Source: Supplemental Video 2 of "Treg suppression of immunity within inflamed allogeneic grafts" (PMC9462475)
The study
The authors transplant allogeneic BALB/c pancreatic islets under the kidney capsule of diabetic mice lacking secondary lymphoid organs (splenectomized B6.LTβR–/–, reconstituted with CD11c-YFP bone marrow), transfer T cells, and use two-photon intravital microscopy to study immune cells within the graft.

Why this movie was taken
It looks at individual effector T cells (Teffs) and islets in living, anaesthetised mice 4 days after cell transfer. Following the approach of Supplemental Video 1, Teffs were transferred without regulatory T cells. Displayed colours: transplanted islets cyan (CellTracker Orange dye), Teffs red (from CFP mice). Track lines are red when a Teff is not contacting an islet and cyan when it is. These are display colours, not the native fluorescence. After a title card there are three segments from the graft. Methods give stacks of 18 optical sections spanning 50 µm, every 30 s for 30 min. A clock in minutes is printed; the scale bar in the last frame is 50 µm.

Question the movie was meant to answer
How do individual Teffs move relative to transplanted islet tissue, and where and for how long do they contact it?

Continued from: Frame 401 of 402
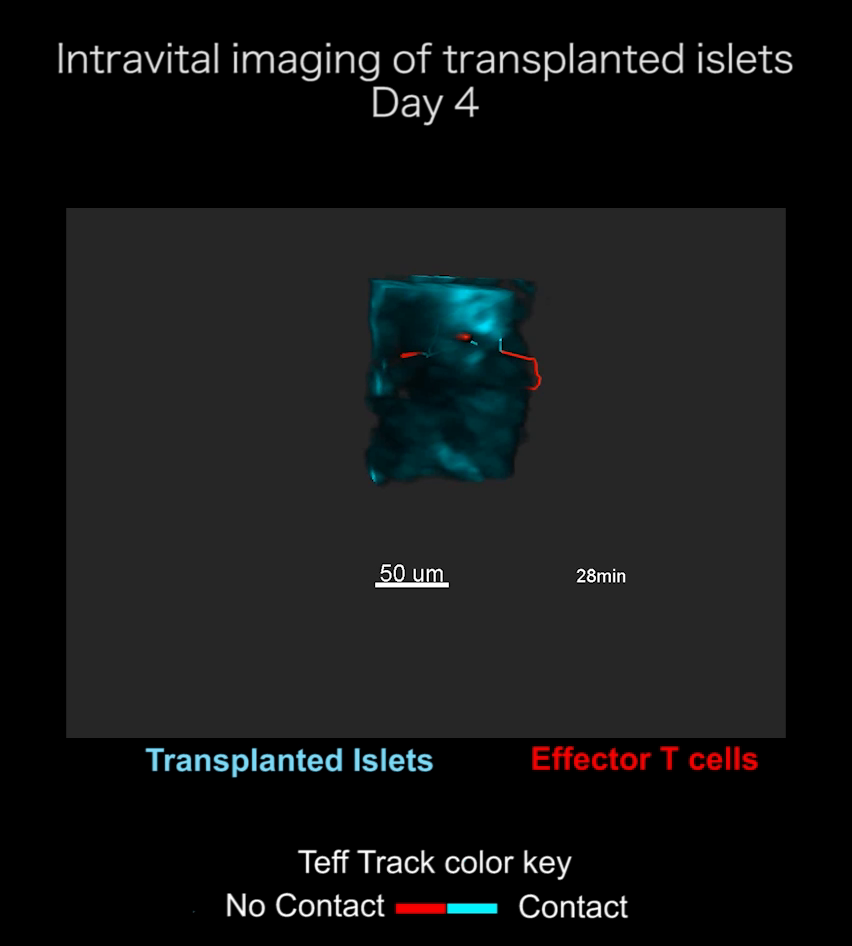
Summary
Four days after transfer, Teffs have reached islet allografts in mice lacking lymph nodes and spleen, where they can meet donor cells directly. They behave as crawling cells that are held and released locally. In the first segment (about 2 to 30 min on its intermittent clock), one Teff at the upper islet margin keeps to a single patch throughout, while another crawls in contact for nearly 20 min, passes it and settles on a new patch. A third crosses a gap in about 5 min, re-engages the islet, pauses about 5 min at a tight contact knot and crawls on, still in contact at the end. In the second, a lobed Teff keeps contact for about 24 min with little net travel, then lengthens and emerges onto the islet's visible face. In the third, a Teff leaves its first contact at 9 to 10 min, crosses the outer flank, makes a second contact of 7 to 8 min, leaves for about 3 min and is in contact again at 28 min. Actin-driven crawling probably competes with adhesion and antigen receptor signalling, but tissue confinement could also hold cells. No islet-cell killing is shown.

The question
Largely answered for single cells, not for the population. Individual Teffs hold, crawl during contact, cross gaps and sometimes return; contacts occur along islet margins, over islet tissue and probably in its interior or deep folds. Frames 75 to 157 show the crossing, pause and a contact of at least 13 min. Frames 162 to 212 and 264 to 281 show one contact of at least about 24 min. Frames 287 to 309, replayed with the islet in frames 310 to 401, show contacts of under 10 min, of 7 to 8 min and one still open. "Prolonged" thus fits some contacts and not others. Typical duration stays unknown: timed cells are few and selected, and several contacts are cut off by the recording. There is no Treg comparison.

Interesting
1. Teffs may work inside the islet. The second segment's cell is largely hidden by islet tissue during contact, shows dimly through the islet centre, then emerges; the third segment's cell vanishes into the islet between visible crossings. The authors' legend describes both as crawling through islets. This could mean infiltration toward interior beta cells. Confidence is moderate, as a deep fold or position behind the islet remains possible in these views. Optical cross-sections with labelled vessels and basement membrane would test it.

2. Prolonged contact does not require arrest. One Teff crawls in contact for nearly 20 min, and the third segment's cell moves at about 4 to 9 µm per minute in contact against about 10 in the gap. In culture, T cells can also keep long contacts with stimulatory spots while motile (PMC5775504), whereas CD8 T cells on islet allografts in the eye were rather stationary (PMC7369940). The behaviour is clear at this resolution; the cause is not. CD11c cells lie among the islets in the companion overview movie but are not drawn here, so a pause could be at one of them. Calcium or Nur77 reporters with labelled CD11c cells, and syngeneic islets as a control, would show whether antigen recognition governs pausing.

3. Teffs may be kept near islets without being held. The third segment's cell turns back from a short excursion to contact, and another reaches back toward a knot it had left. Local chemokine could do this: in a diabetes model, blocking CXCR3 made T cells in islets more motile (PMC5990596). Confidence is low, because random turning or confinement could suffice. CXCR3 blockade, collagen imaging and comparison with randomized tracks would test it.

